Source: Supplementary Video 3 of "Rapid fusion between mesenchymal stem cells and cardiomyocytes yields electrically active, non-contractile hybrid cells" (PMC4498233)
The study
The authors co-culture human bone marrow mesenchymal stem cells (hMSCs) with neonatal rat ventricular myocytes (NRVMs) in a sparse layer on a dish, and ask how the two cell types interact, including whether they fuse and what properties any resulting cells have.

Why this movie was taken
The text cites it for live cells in the first few hours of co-culture, with no drug mentioned. The labelling is probably the paper's standard scheme: hMSCs carry the calcium indicator GCaMP3 (green, brighter when calcium rises) and NRVMs carry mCherry (red, a cell label). It is a single panel; the first frame shows green and the last shows red, so the channels are shown at different times. The order in between, the frame interval and the exact culture age are not stated. A white scale bar is present, but its length is not given for this movie.

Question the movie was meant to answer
Early in co-culture, which cells carry green, red or both labels, and do they show calcium changes or contractile movement?

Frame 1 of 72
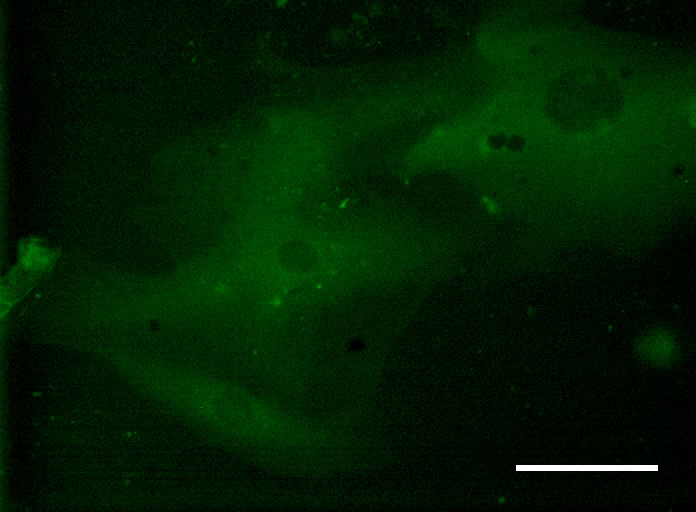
The stromal cells lie flat and well spread on the dish, and their GCaMP3 glow is dim and fairly even, which fits low resting calcium. One frame cannot separate calcium level from indicator amount or cell thickness, though. GCaMP3 is calmodulin-based and brightens when calcium enters the cytosol from internal stores or across the membrane. It is largely kept out of nuclei, so the nuclei stand out as dark ovals, clearly in the large upper cell and the central cell and faintly in the spindle-shaped cell below. The smaller dark holes are probably vacuoles or lipid droplets, and the bright specks may be autofluorescent lysosomes or debris.

The partners, neonatal ventricular myocytes, normally fire action potentials that release calcium from the sarcoplasmic reticulum and drive contraction. Their mCherry is not displayed here, so myocytes and double-labelled cells cannot yet be identified. The small rounded, blurred body lying apart from the spread cells could be a loosely attached cell above the focal plane, but its identity is open.

The experiment asks whether myocyte-like calcium transients or beating appear in GCaMP3 cells, and whether any also carry mCherry. Both labels in one cell would suggest fusion or transfer of contents; passive tugging by a beating neighbour could mimic contraction.

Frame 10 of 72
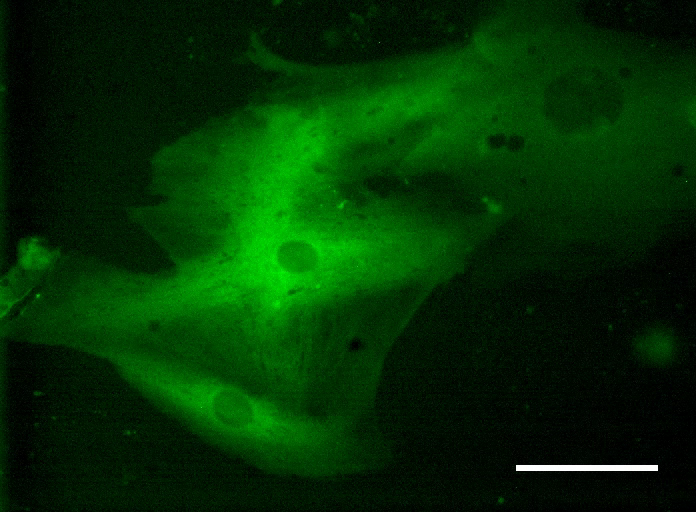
The central stromal cell and the spindle-shaped cell below it raise their cytosolic calcium together, and the cell layer contracts as they do. GCaMP3 stays low through frame 4, jumps by frame 5, is brightest around frames 7 to 9, at about three times its starting level beside the central nucleus, and has only begun to fade by frame 10. Their dim start therefore reflected low calcium rather than scarce indicator. The region around the nucleus leads and the arm toward the upper cell catches up by frame 7, suggesting a spreading wave. The nucleus peaks a frame or two later, as if calcium reaches a small nuclear pool of indicator.

From that same frame 5, specks in the central cell and in the layer beyond its arm shift in different directions, furthest around frames 8 to 9 and by up to about a tenth of a nuclear width, while debris at the margin stays put. This is local shortening, not stage drift. A calcium rise locked to contraction fits coupling to beating myocytes or a myocyte-like cell better than the independent, asynchronous oscillations known in stromal cells (PMC5397732). Calcium and motion start within one frame, so which comes first is unresolved.

The upper cell's lobe beside the arm begins to brighten slowly from about frames 6 to 7, while its main body hardly changes.

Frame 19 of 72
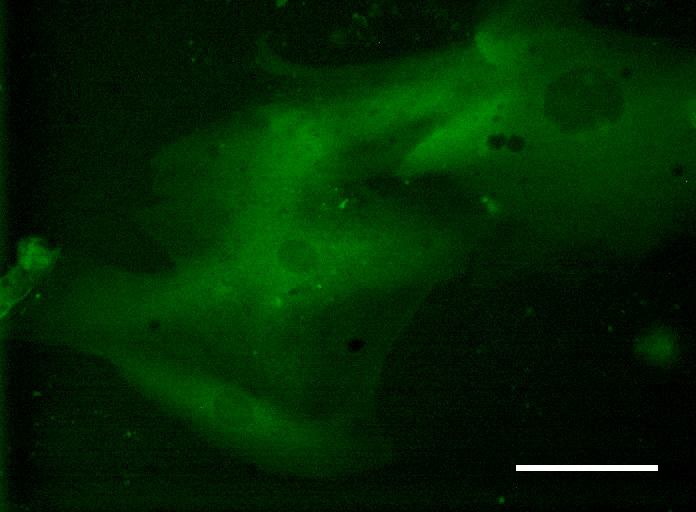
The central and spindle-shaped cells are now clearing their calcium together, and the contraction has relaxed. The displaced specks return to rest by about frames 16 to 17, when roughly a third of the perinuclear GCaMP3 rise still remains, and by frame 19 about a fifth is left. Movement thus ends before the indicator does, as can happen when force falls early in calcium removal; GCaMP3 also binds calcium tightly and releases it slowly (PMC4630588). The fall is much slower than the rise, as expected when SERCA pumps refill the stores and plasma-membrane pumps export the rest. The rounded cell nearby keeps its brightness, so bleaching is unlikely. The central nucleus loses contrast with its cytosol, which fits slower clearance from the nuclear pool.

The upper cell's response keeps spreading away from the central cell. The tip of its lobe is half-way up by about frames 9 to 10 and levels off around frame 15, while the parts farther in are still climbing, and a patch at its upper margin rises to a plateau. That order suggests a slow wave passed from the arm, perhaps calcium or IP3 through gap junctions or a cytoplasmic bridge, although independent release is possible.

One calcium transient has accompanied one contraction so far; neither has repeated.

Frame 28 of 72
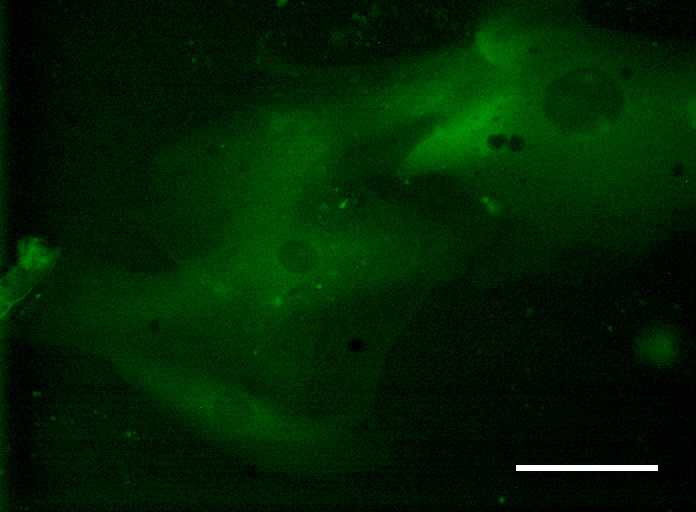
The central and spindle-shaped cells keep removing calcium from the cytosol, and GCaMP3 falls smoothly in both. Around the central nucleus it is nearly back to its starting level, but the far end of the arm, beside the upper cell, still holds about two fifths of its rise. The arm may clear more slowly, or it may still be receiving calcium or messenger. The decline is now shallow, as expected when pumps work against a shrinking calcium load. The central nucleus stands out more clearly again, consistent with its calcium draining after the cytosol's.

The response in the upper cell continues to move inward within the lobe. The tip nearest the central cell has begun to dim, while the middle reaches its maximum and the part nearest the vacuoles is still rising. The cytosol beside the vacuoles and around the nucleus stays essentially level, so the rise remains confined to the lobe and its margin. Bleaching alone cannot explain these opposite trends within one cell. Delayed signalling from the neighbour fits this order, but so does independent store release that spreads within the lobe.

Specks, outlines and nuclei stay in place, so the layer is at rest and neither a second beat nor a second transient occurs.

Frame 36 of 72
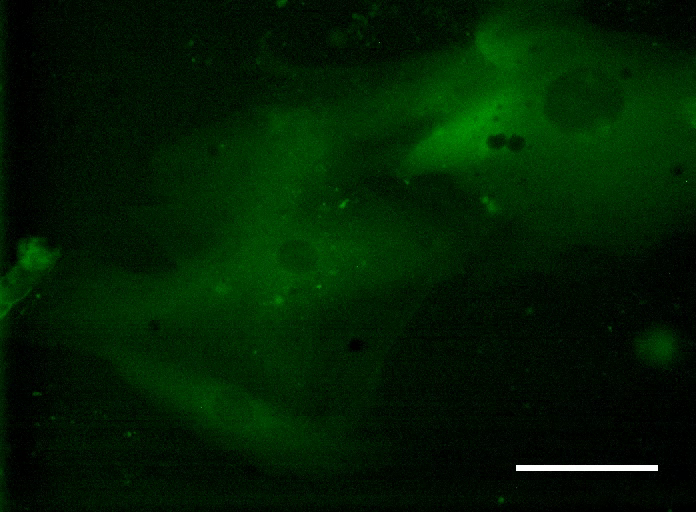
The central and spindle-shaped cells have recovered around their nuclei. GCaMP3 there is back at its starting level, so pumping and export now probably balance leak. The far end of the central cell's arm lags and still sheds calcium through this interval, with nearly a quarter of its rise left at frame 35. Neither cell fires a second transient, so any refilled stores have not released again.

The upper cell has passed the top of its slow response in the parts nearest the arm. The lobe's tip, the thin strip above it and the patch at the upper margin dim modestly, while the middle and inner lobe stay near their maximum. The cytosol around its nucleus changes little. The region that responded first is therefore recovering first, as expected of a wave that passed inward. A slight, uneven dimming of frame 36 is the channel beginning to close and not a calcium change.

Specks, nuclei and vacuoles hold their positions, so the layer has stayed relaxed since the single contraction that accompanied the transient. With mCherry not displayed, the myocyte content of these cells remains untested.

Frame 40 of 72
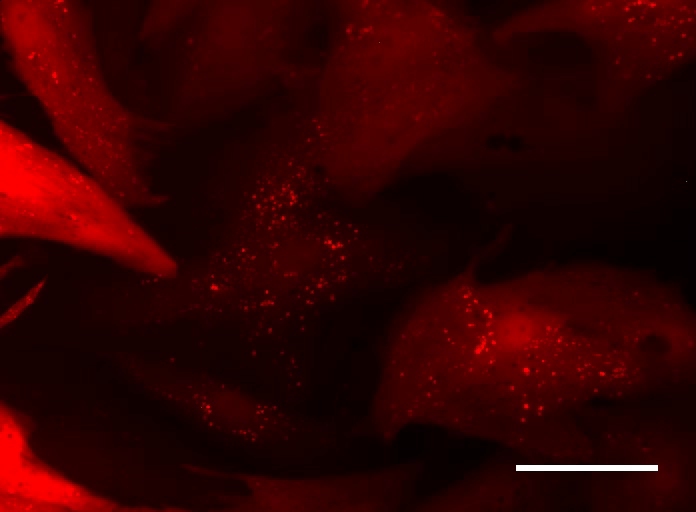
The dish also holds mCherry-labelled cells, which lie among and against the stromal cells rather than replacing them. The loss of GCaMP3 and appearance of mCherry are a switch between channels, not a calcium fall or new expression, and the field is still only partly and unevenly lit. Strong diffuse mCherry marks tapered cells and a broad cell whose edge follows the central stromal cell's border, so the two probably touch. These should be myocytes, though labelled cardiac fibroblasts are possible.

The central and spindle-shaped stromal cells contain bright puncta around their nuclei but only weak diffuse signal. That pattern fits uptake of vesicles or myocyte debris into lysosomes, or stromal autofluorescence. It also fits fusion: in companion time-lapses from this study, a mCherry cell that merges with a GCaMP3 cell keeps its puncta while its diffuse mCherry becomes faint. Puncta with weak diffuse label therefore do not rule fusion out, nor prove it.

The blurred rounded body, earlier described as lying apart, coincides with a dark gap in the broad mCherry cell, so it probably sits on or in it. The central cell's puncta sit slightly off the rest position and are settling back, which looks like the end of a beat.

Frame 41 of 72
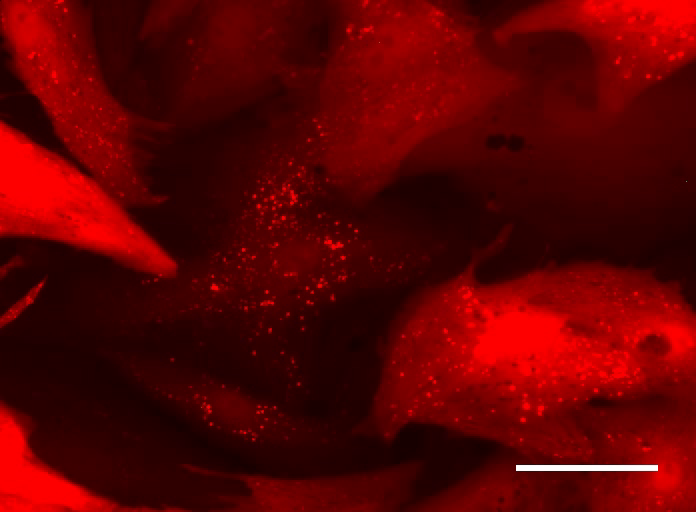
The mCherry-labelled cells do not fire here; they simply come into full view as the channel finishes opening. The brightening is graded smoothly across the field, small around the tapered cells and about fourfold on the opposite side, and labelled cells, weakly labelled cells and gaps without cells all follow it. The broad cell and its neighbours appear to jump only because they lie on the side lit last. The puncta of the central stromal cell brighten by about half as well, as expected for their place in that gradient. mCherry is not a calcium sensor, and nothing here requires a second indicator or a synchronised transient.

Fully lit, the layer shows how closely the two populations are packed: labelled cells border the central stromal cell on several sides, which gives plenty of contact for junctions, transfer or fusion. The upper vacuolated cell carries weak diffuse signal, and its vacuoles stay dark.

The central cell's puncta and the nearby labelled cells complete a slight return toward rest, of about one hundredth of a nuclear width in this frame. That continues the relaxation of an earlier, mostly unseen beat; the broad cell itself does not move.

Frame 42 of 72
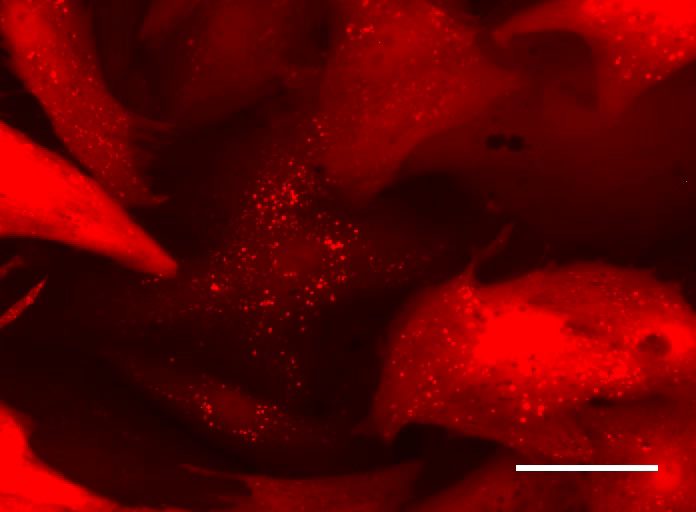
The labelled cells are now fully lit and essentially relaxed. The broad cell beside the central stromal cell gains only a few percent, as do its neighbours on that side, which is the last of the channel opening and not calcium release. Clipping around the broad cell's nucleus hides how much mCherry it holds, but a calcium-insensitive label would not report activity there anyway. Contraction in this channel has to be read from movement.

Movement is almost over. The central cell's puncta and the labelled cells beside its arm are within about one hundredth of a nuclear width of their rest positions, and the broad cell's puncta, the dark gap under the rounded body and its thin process do not shift. The layer is therefore between beats, and this is the reference against which any shortening should show.

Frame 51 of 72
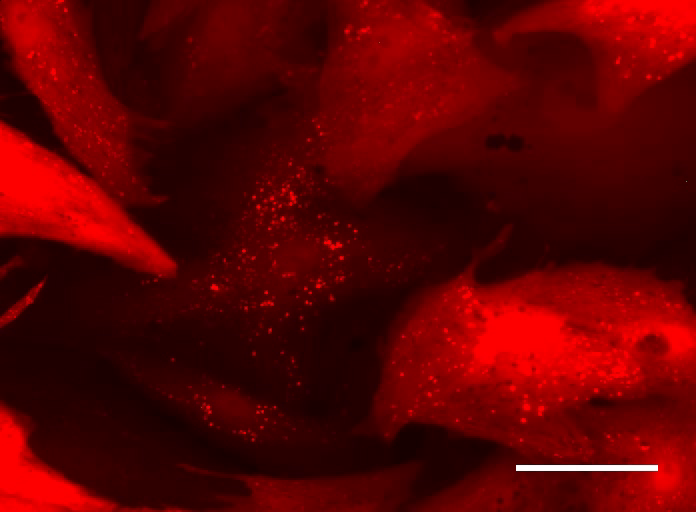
The layer contracts. After resting through frame 49, labelled cells beside the central cell's arm start to move at frame 50 and are near full shortening by frame 51. The moderately labelled cell that crosses the arm and the dimmer labelled cell next to it are drawn toward a common point by roughly a twentieth to a tenth of a nuclear width. Neighbouring regions move in different directions while debris at the margin stays put, so this is contraction, not drift. The abrupt start fits an action potential releasing sarcoplasmic reticulum calcium in myocytes, which plain mCherry cannot show directly.

The central stromal cell moves too. Its upper puncta shift toward its own centre and away from the dimmer labelled cell, so the strip between them is stretched. The cell's two flanks also draw inward, though less and about a frame later. That is what active shortening of the GCaMP3 cell would do, but a pull from other neighbours through adhesions could contribute. The broad cell, its thin process and the tapered cell's tip barely move, so they are quiet, stiff or firmly attached.

The central and spindle-shaped cells keep perinuclear puncta with weak diffuse label, brighter over their nuclei than expected of vesicles alone.

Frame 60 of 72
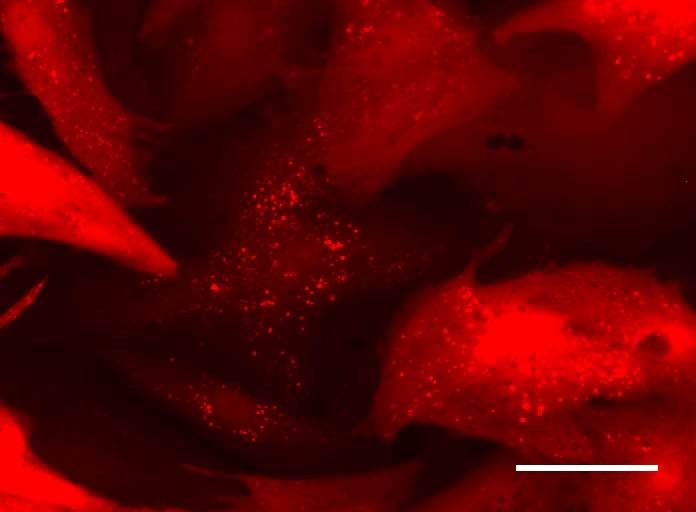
The layer holds its contraction and then relaxes. The labelled cells beside the central cell's arm and the central cell's puncta stay displaced through about frames 55 to 56, then return over frames 57 to 60 and come close to their rest positions. Fast shortening, a brief plateau and slower lengthening are the mechanical signature of a myocyte twitch: relaxation waits for SERCA and sodium-calcium exchange to remove the calcium that drives crossbridges. The cycle lasts about ten frames, close to the span of the movement that accompanied the GCaMP3 rise, so the two halves of the movie probably show the same kind of beat.

The central GCaMP3 cell relaxes with its neighbours, and both its flanks move outward again. Coupled or shared excitation would explain this, as would elastic recoil after passive stretch.

Diffuse mCherry stays level in the moving cells through the whole cycle, as expected of a label that does not sense calcium. The broad cell and the tapered cell's tip take little part. The stromal cells gain no further diffuse mCherry, so no new cytoplasmic mixing is detected.

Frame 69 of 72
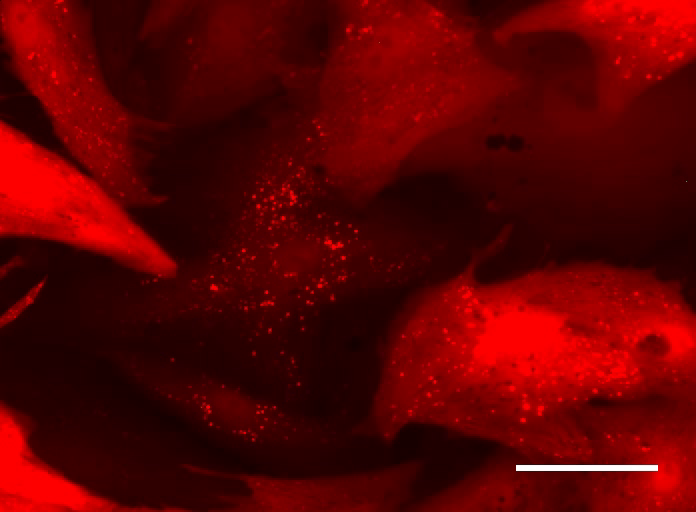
The layer beats a second time. The labelled cells beside the central cell's arm start to shorten at frame 61, eleven frames after the previous onset, reach full displacement by about frames 62 to 63, hold it to about frame 66 and are most of the way back by frame 69. The pattern and size match the first beat almost exactly, so the same cells are shortening against the same attachments. That repeatability points to true excitation-contraction cycling and not to a chance retraction.

The central GCaMP3 cell again follows within about a frame, its puncta drawing toward its centre and then returning. The puncta therefore report the deformation of the whole cell, over and above any lysosomal jostling. Because similar puncta occur in strongly labelled cells, they could have come from a myocyte by fusion as well as by uptake, and do not settle which.

The broad cell and the tapered tip again barely move. The upper cell's vacuoles hardly shift either, so it neither beats nor is pulled strongly, although it touches the active region.

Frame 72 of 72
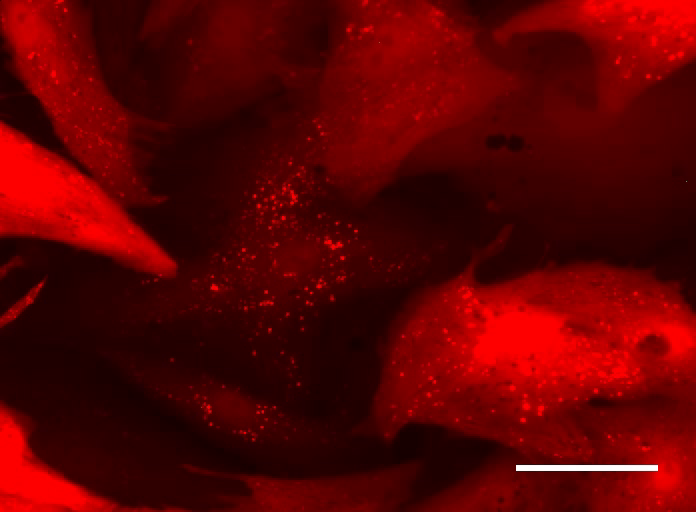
The layer ends the movie almost relaxed. The labelled cells beside the central cell's arm and the central cell's puncta complete their return from the second beat by frames 70 to 71, and no clear third beat has begun. The broad cell is unchanged.

Overall, the GCaMP3 transient shared by the central and spindle-shaped cells began in the same frame as a contraction, and the same region contracted twice more while mCherry was shown. That fits calcium tied to beating better than an independent stromal oscillation. The central cell also carries weak diffuse mCherry, roughly double the signal of nearby gaps and stronger over its nucleus, where GCaMP3 is low. Soluble mCherry can enter nuclei, so this cell is the best double-label candidate, although channels shown at different times cannot separate fusion from smaller transfers or overlap.

The moderately labelled cell above it ends sharply where the bright GCaMP3 lobe begins, so that lobe belongs to a separate cell, and the central cell's arm passes over or under the labelled cell.

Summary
Spread stromal cells and mCherry-labelled cells share a crowded layer that beats. The channels appear in sequence and times are known only as frame numbers. The central and spindle-shaped GCaMP3 cells raise calcium together by frame 5, peak at frames 7 to 9 and recover around their nuclei by about frames 26 to 28; the central cell's far arm is still clearing at frame 35. The layer contracts from that same frame 5, moving by up to about a tenth of a nuclear width, and relaxes by about frame 17. The upper, vacuolated cell responds slowly: its lobe brightens from about frames 6 to 7 in order of distance from the central cell's arm, over some 20 frames.

The brightening at frames 40 to 42 is the mCherry channel opening across the field, not a calcium transient. The layer then contracts twice more, from frames 50 and 61, each time for about ten frames. Labelled cells beside the central cell's arm move most, the central GCaMP3 cell moves with them, and the broad cell barely moves. mCherry intensity stays level throughout.

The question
The movie answers this partly. Several cells carry GCaMP3 (frames 1 to 36) and others strong diffuse mCherry (frames 41 to 72). The central and spindle-shaped cells carry GCaMP3 and mCherry-channel puncta; the central cell also has weak diffuse signal, about twice that of nearby gaps, so it is the best double-label candidate. Calcium rises strongly in these two cells and slowly in a third. Contractile movement is clear but small: once with the calcium rise and twice in the mCherry half. Calcium locked to a beat is myocyte-like behaviour in a GCaMP3 cell. It does not by itself show fusion, because coupling to beating neighbours could produce it, and only one calcium transient was captured.

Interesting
The calcium rise and the contraction begin in the same frame. Stromal cells alone oscillate asynchronously (PMC5397732), so shared excitation is likelier than chance, with moderate confidence from one event. The central cell's flanks draw toward its own centre while the strip between it and one labelled neighbour stretches, which hints that it shortens actively. Gap-junction block, blocking contraction while imaging calcium, and sarcomere staining would separate fusion, coupling and passive tugging.

A glow in the mCherry channel lies over the nuclei of both cells, brighter than the cytosol, where GCaMP3 is low. GCaMP3 bleed-through cannot easily explain that; soluble mCherry can, as could out-of-focus puncta. In companion time-lapses, cells merging with a mCherry cell keep puncta while diffuse mCherry fades, much as here. Confidence in some mCherry content is moderate, and in fusion lower. Single-label controls and species-specific nuclear markers would test it.

The upper cell's response spreads from the point where the arm meets it, as a slow wave that arrives well after the contraction began. Calcium or IP3 crossing gap junctions or a narrow bridge would fit; photobleaching recovery across that contact would test it.

